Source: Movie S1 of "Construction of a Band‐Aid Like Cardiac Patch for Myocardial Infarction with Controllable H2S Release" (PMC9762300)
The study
The authors make a heart patch from electrospun bovine serum albumin fibres (about 4 µm wide), add a hydrogen sulfide donor and black phosphorus nanosheets to parts of it, and test it in cell culture and in rats after myocardial infarction.

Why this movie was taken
It belongs to the tests of the mechanical properties of the albumin scaffold. Cardiomyocytes are on the scaffold (elsewhere in the paper, neonatal rat primary cells are used). The view is through a light microscope, without fluorescent colours; no marker is stated. It is a single panel, apparently a microscope display refilmed with a separate camera: the screen edges, a mouse pointer and a screen button are visible, and the framing of the screen differs between the first and last frames, so camera motion must be separated from motion within the picture. No clock or scale bar is visible; time since seeding, magnification and frame interval are not given. About half of the frames are duplicates.

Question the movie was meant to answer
How does the scaffold behave, mechanically, when it carries living cardiomyocytes?

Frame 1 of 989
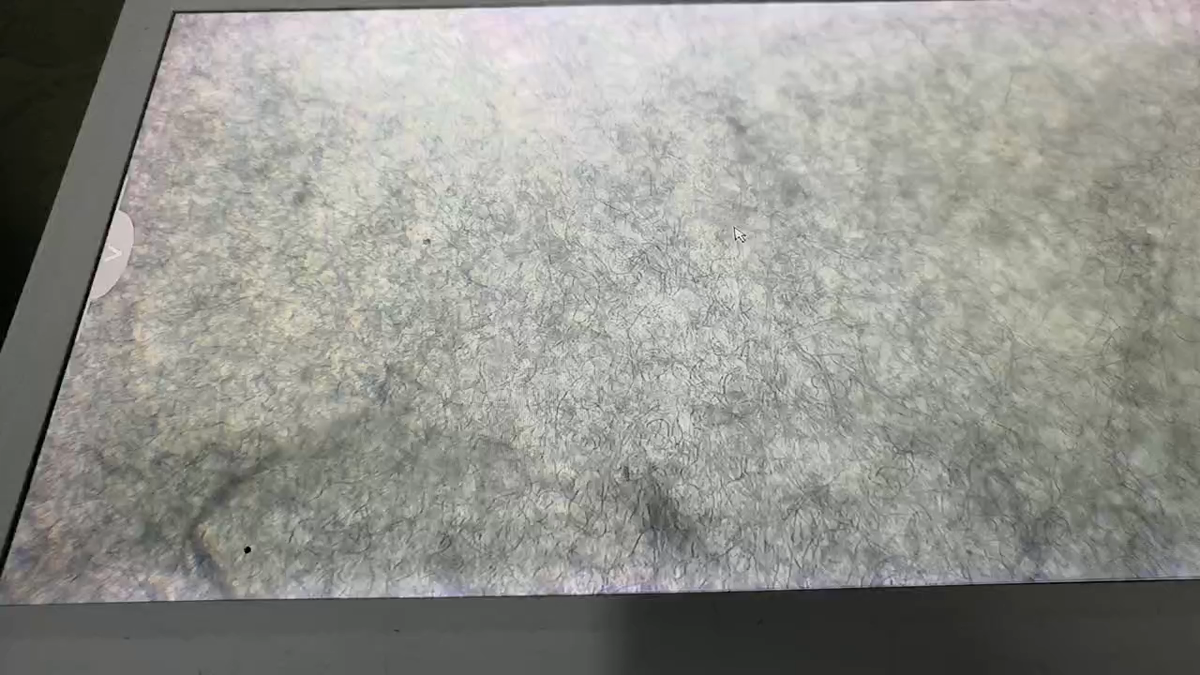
The system is a soft mat of electrospun bovine serum albumin fibres carrying cardiomyocytes, in effect a simple engineered heart tissue. In cardiomyocytes generally, each action potential lets calcium into the cytosol, myosin pulls on actin and the sarcomeres shorten; calcium is then pumped back into the sarcoplasmic reticulum and the cell relaxes. Neonatal rat cells, which the authors use elsewhere, often beat spontaneously, and gap junctions can synchronise neighbours. Integrin-based adhesions pass the pull to whatever the cell grips, probably here the fibres themselves or serum and matrix proteins coating them. A compliant mat should bend with each beat and spring back elastically; a stiff one would hold the cells nearly still. The movie tests which happens, with fibre displacement as the readout of cell force.

In this frame the albumin fibres form a dense, continuous mesh, curved and crossing with no obvious common direction, so the mat offers no clear alignment cue like that of ventricular muscle. Darker patches are probably thicker or folded mat, or cell clusters; without a label, individual cardiomyocytes cannot be told from the fibres. The mesh shows no obvious tear, but a single frame cannot reveal whether the cells are contracting or at rest.

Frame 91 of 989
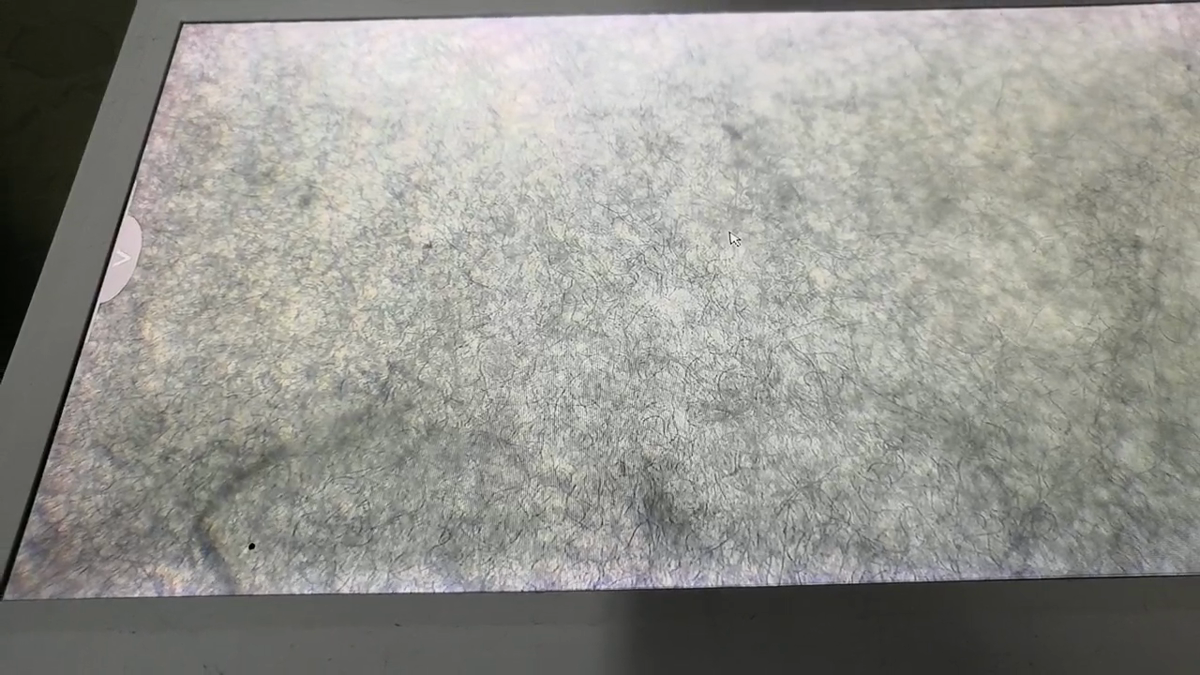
The cardiomyocytes are beating, and the albumin mat moves with them as one sheet. At frame 1 the mat is already pulled toward the margin beside the fold; it slides back to rest by about frame 13, stays still, then makes a complete twitch from frame 61 to 81. Fibres around the pointer, the dark speck beside the fold and a small central dot all shift in the same direction at the same moment, while those three marks stay fixed to the display. The movement therefore belongs to the mat and not to the hand-held refilming camera, whose drift carries fibres and marks together.

The twitch rises within a few frames, is held for about ten and falls back more gradually. That is the time course expected when calcium triggers sarcomere shortening and is then pumped away. The simultaneous pull suggests that gap junctions couple many cells, although the cells themselves cannot be seen. By frame 91 the fibres are back at their starting place, so the mat is soft enough to be moved by the cells and elastic enough to return. A knock to the dish could also displace the mat, but would probably not give a held plateau.

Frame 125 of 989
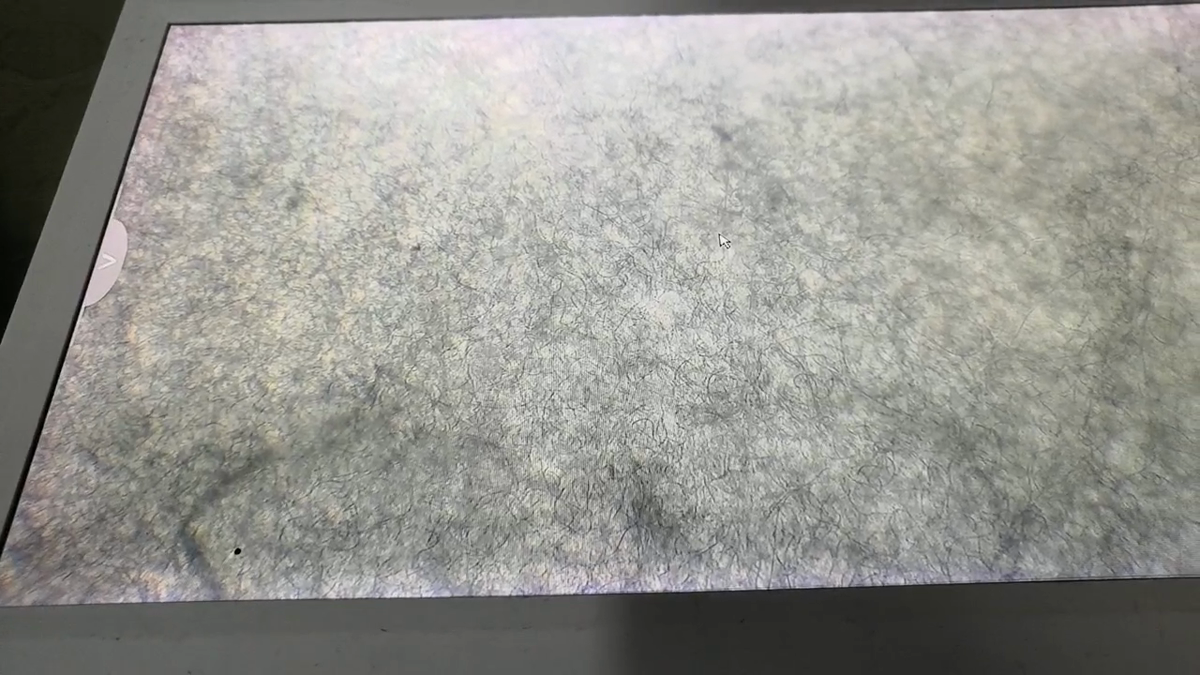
The mat rests between beats. Its fibres keep their spacing from the pointer, the speck and the central dot throughout, so the cardiomyocytes are in diastole: cytosolic calcium is low, few cross-bridges pull, and the albumin mesh alone sets the shape. The last twitch ended near frame 81, so by frame 125 the rest has already lasted more than twice as long as the twitch did.

The mat shows neither rebound nor creep in this time, as expected if fluid and fibre friction damp the recoil and the fibres return to their original curvature. The small variation in the fold's darkness comes without displacement and is optical. What sets off the next beat is not visible; in neonatal ventricular cultures, some cells drift spontaneously to threshold and excite their neighbours, and that is probably what is being waited for here.

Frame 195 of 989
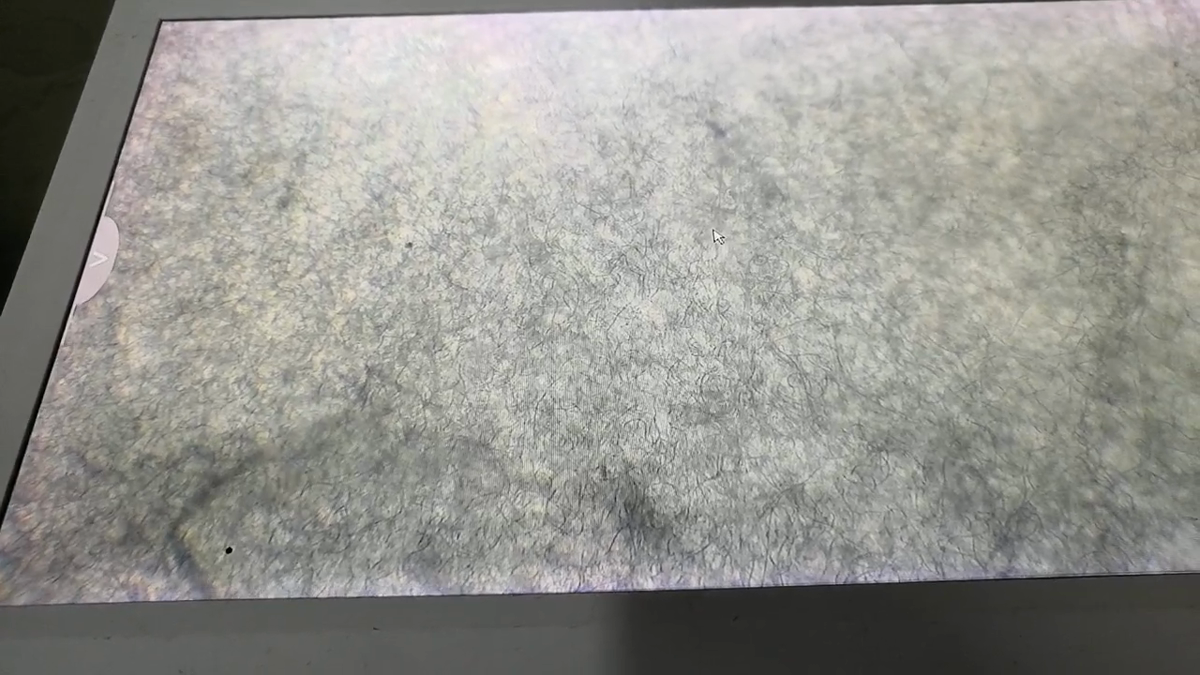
The cardiomyocytes beat twice in this interval, the second time early. The mat is pulled along its usual path from about frame 159, is held, and is back at rest by about 179. Only some ten frames later, at 191, it is pulled again, and at 195 it is still held near full displacement. The earlier gap between beat onsets was about 100 frames; this one is about 32, so the rhythm is irregular.

The mat has returned to rest before the second pull, so these are two separate twitches with relaxation between them rather than one prolonged contraction. An early beat of this kind probably comes from a second pacemaker-like group of cells, or from spontaneous calcium release following the first beat; the movie reports neither voltage nor calcium. The 4 µm fibres evidently do not hold the cells still: the whole visible mesh follows each pull in the same direction, with the fold and the central fibres moving together.

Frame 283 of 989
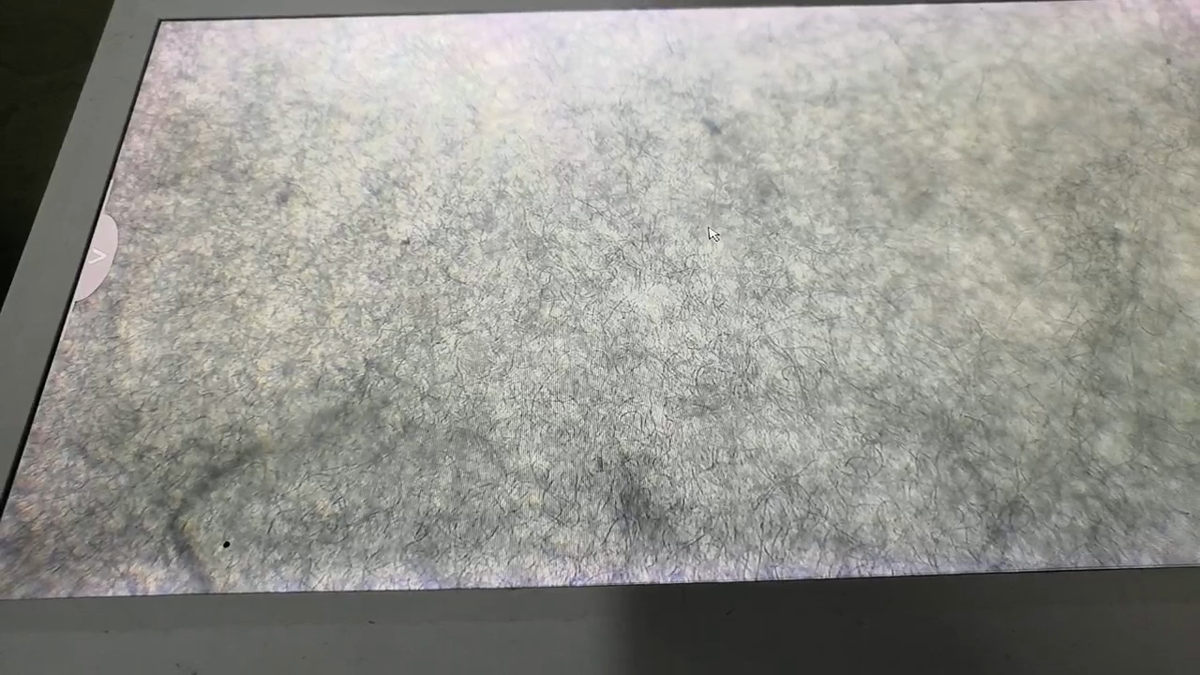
The early beat lets go and the mat makes another complete twitch. The mat is back at rest by about frame 207, is pulled again from about 255 and has returned by about 275, so frame 283 shows diastole. Onset-to-onset spacing is now about 64 frames, twice that of the early beat.

The early beat moved the mat about a fifth less than the beat just before it, and the pull is stronger again after the longer rest. Cardiac muscle generally behaves this way: after a short interval, calcium-release channels and sarcoplasmic stores have not fully recovered, so less calcium reaches the myofilaments. This would be mechanical restitution read through the fibres, though one early beat is thin evidence.

Loops and crossings keep their curvature and spacing to one another even at peak displacement. The mesh is therefore mostly carried along as a sheet, with little bending of single fibres, as expected if many adhesions or fibre crossings share the load.

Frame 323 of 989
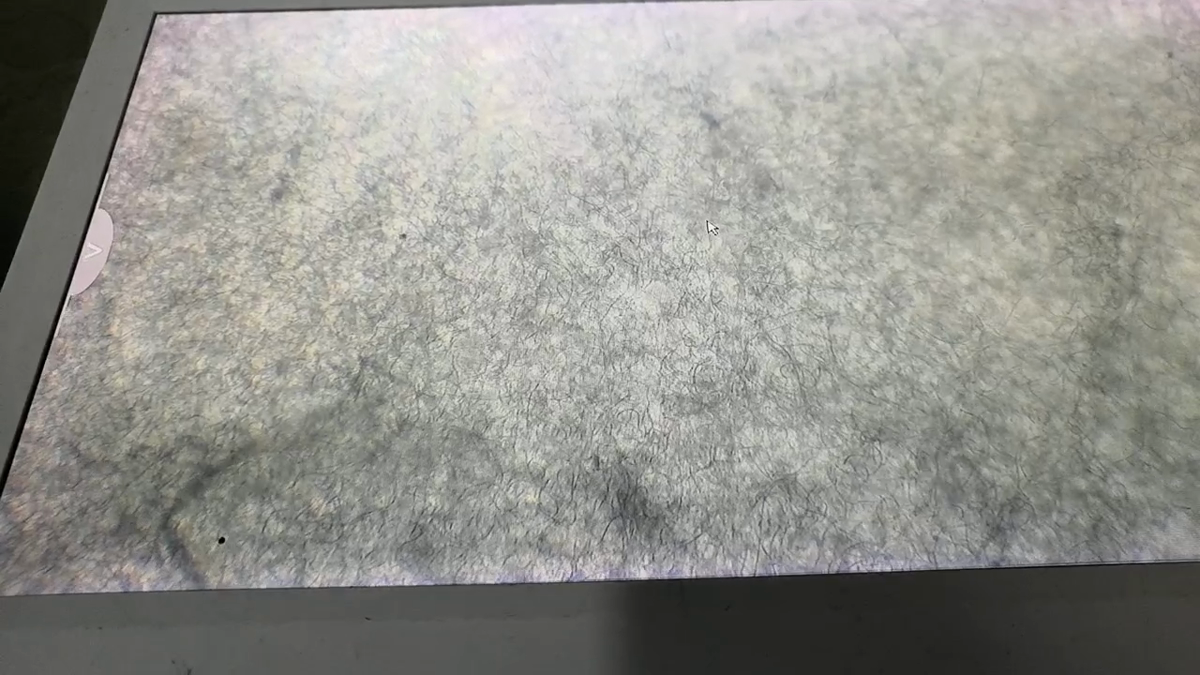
The mat is caught early in a new beat. It rests until about frame 319, and by 323 it has already moved most of its usual stroke toward the margin beside the fold. The onset comes about 66 frames after the previous one, nearly the same spacing as before, so the beat has settled into a steadier rhythm for two cycles.

The fold does not move alone. Fibres around the central dot and near the pointer shift at the same moment within the frame sampling, so the change in the fold is its share of a whole-mat pull. Its broadening in this frame is partly smear, because the mesh is moving while the image is formed; the speck stays sharp because it is fixed to the display.

So rapid a start suits calcium-triggered cross-bridge attachment spreading quickly through coupled cells. Fibroblast tightening would be far slower, and a camera movement would carry speck and pointer along with the fibres.

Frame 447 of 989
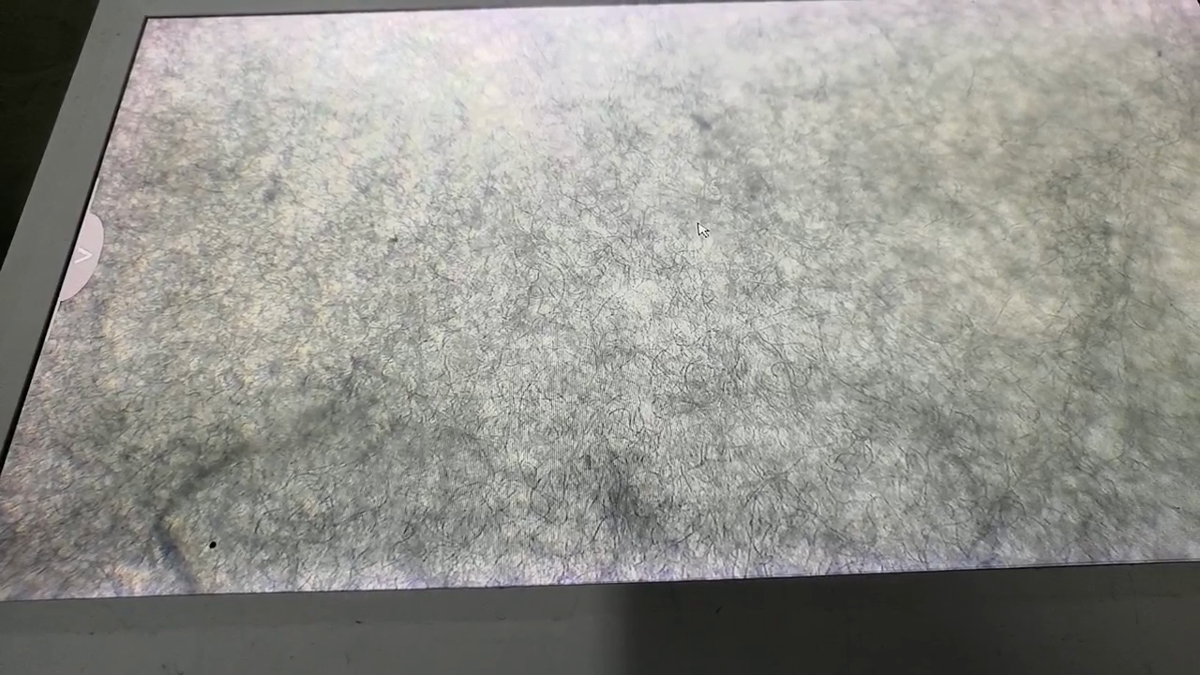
The cardiomyocytes relax and beat once more, then fall quiet. The pull seen at frame 323 is held until about 331, and the mat is back at rest by about 339. A second complete twitch follows from about 375 to 395, some 54 frames after the previous onset. From then to 447 the mat does not move.

Relaxation takes about eight frames, a little longer than the rise. Two processes probably share it: the sarcoplasmic reticulum takes calcium back up and cross-bridges release, and the displaced albumin mesh springs back against fluid drag. The return goes along the same path to the same place, with the fold regaining its angular outline, so two more cycles leave no lasting deformation.

The speck does not travel with the fibres, so it is debris on the display or in the optics; mat displacement can be read against it directly.

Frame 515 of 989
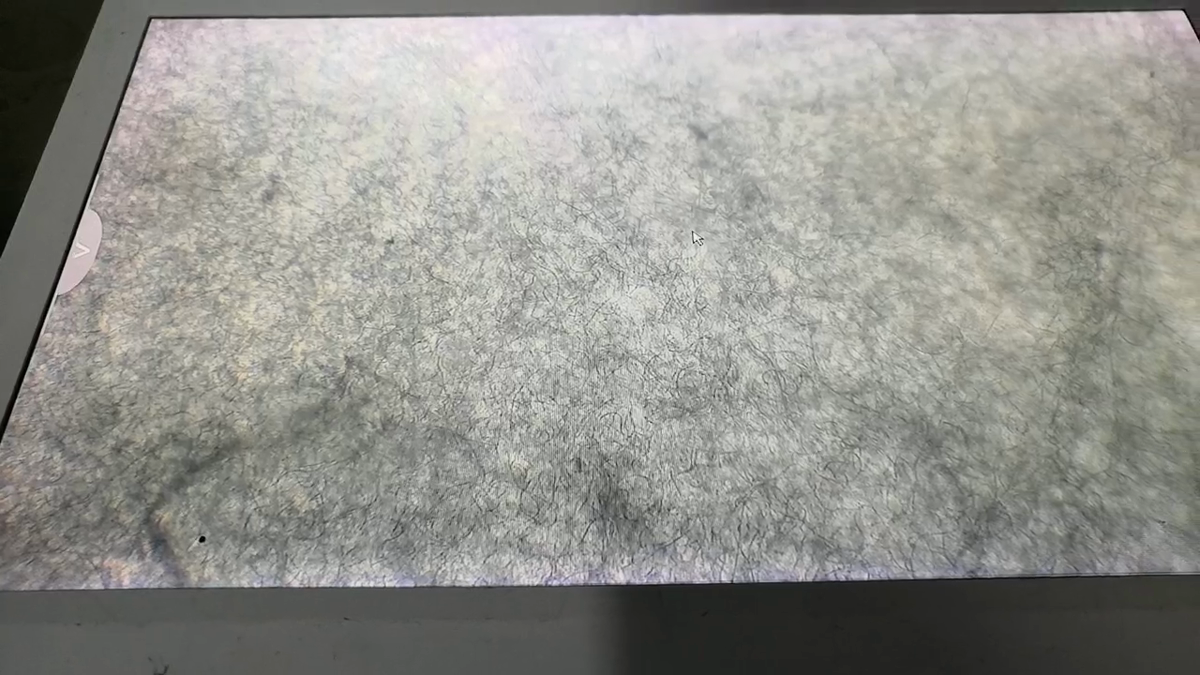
The cardiomyocytes pause. The mat stays at its rest position through the whole interval, and by frame 515 it has been still for about 120 frames, longer than any earlier gap between twitches. The pale central area and the loops around it keep their outline and their spacing from the pointer.

The cells were beating shortly before, so this stillness is a gap in excitation, not a mat too stiff to move or cells too weakly attached. Irregular intervals with occasional long pauses are also recorded in cultures of neonatal or fetal murine ventricular cells, where the site that starts each beat often changes (PMC9541716). A pacemaker-like group may have fallen silent here without another taking over.

With no pull on it, the mat neither sags nor creeps. Its resting shape is therefore probably carried by the fibres and their attachments, and does not depend on a beat having just passed.

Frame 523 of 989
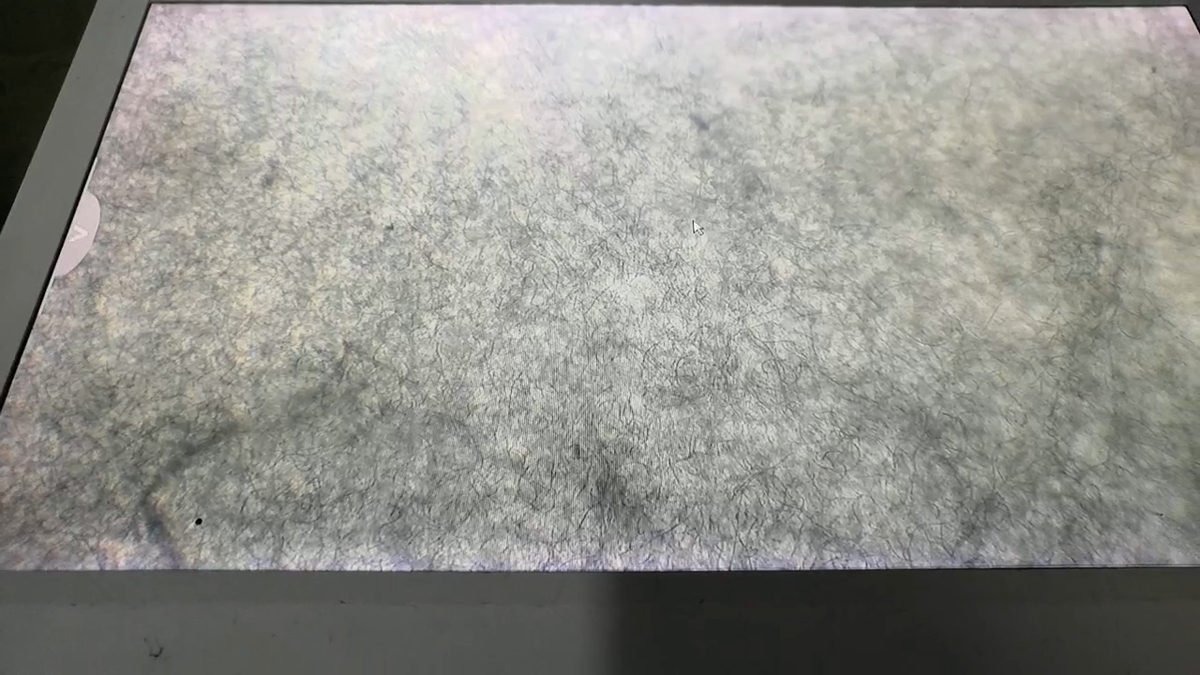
The pause continues. Over these eight frames the mat keeps its place relative to the speck, the central dot and the pointer, so the cells remain in diastole. Earlier twitches crossed most of their stroke in about six frames, and a beat starting early in this interval would already be obvious.

The slight softening of the fold comes without displacement, while refilming stripes appear and the camera tilts; it is optical.

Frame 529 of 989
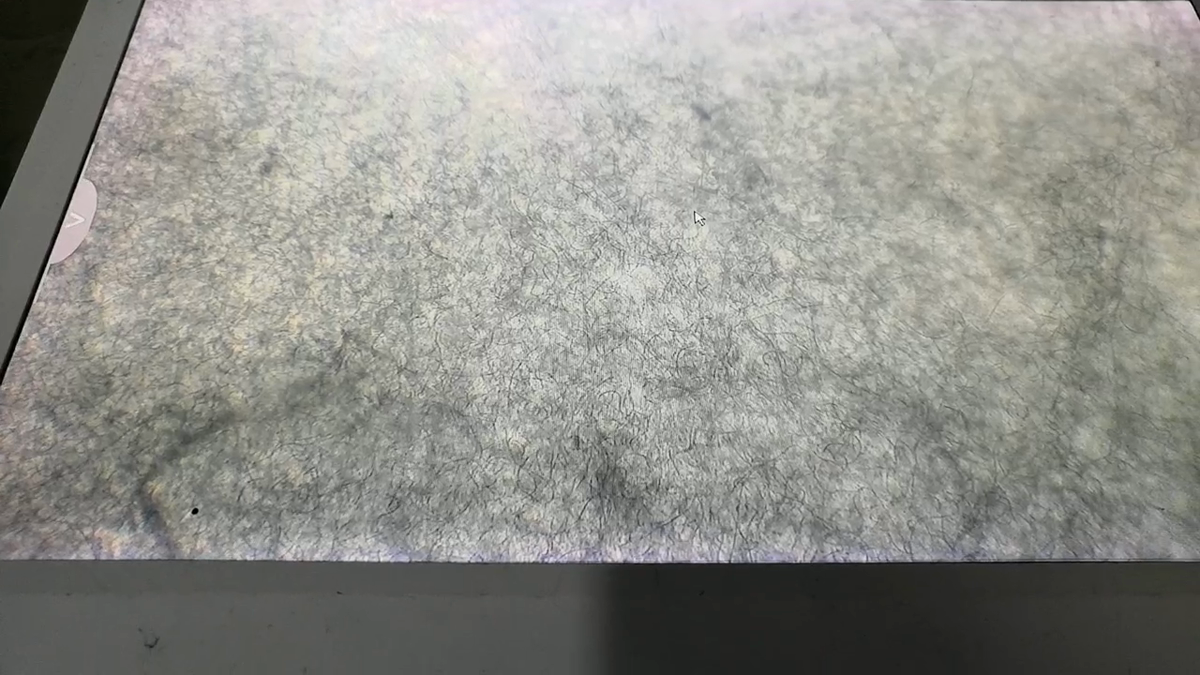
The mat stays at rest, and the pause in beating goes on. The apparent shift of the fold's bend in the last frame is not shared by the mesh, whereas in every beat so far the fold and the central fibres have moved together. It comes as the camera tilts and is a perspective effect, not the start of a pull.

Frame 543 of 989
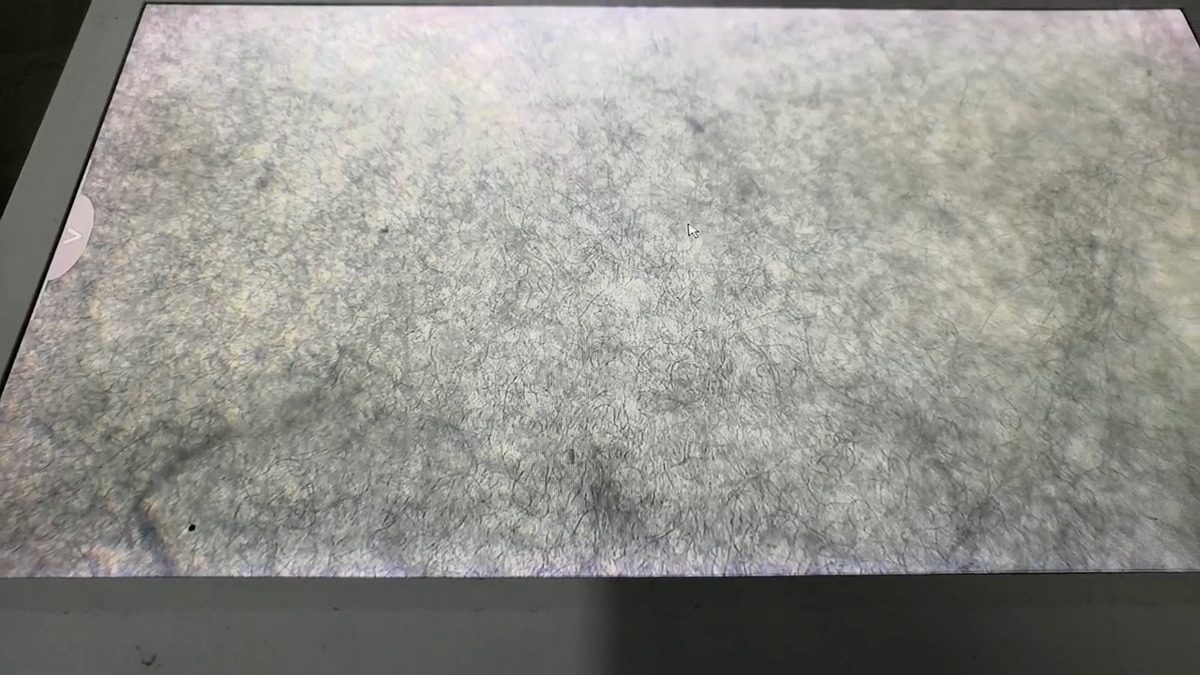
The cardiomyocytes remain quiet through these fourteen frames, close to the length of a whole twitch. Central loops, pale area and fold keep their places apart from slight offsets that run in opposite directions in different parts of the mat. That pattern fits the tilting refilming camera; a beat moves all parts the same way.

The rounding of the fold is therefore not a local contraction of a loose edge. The pause has lasted since about frame 395.

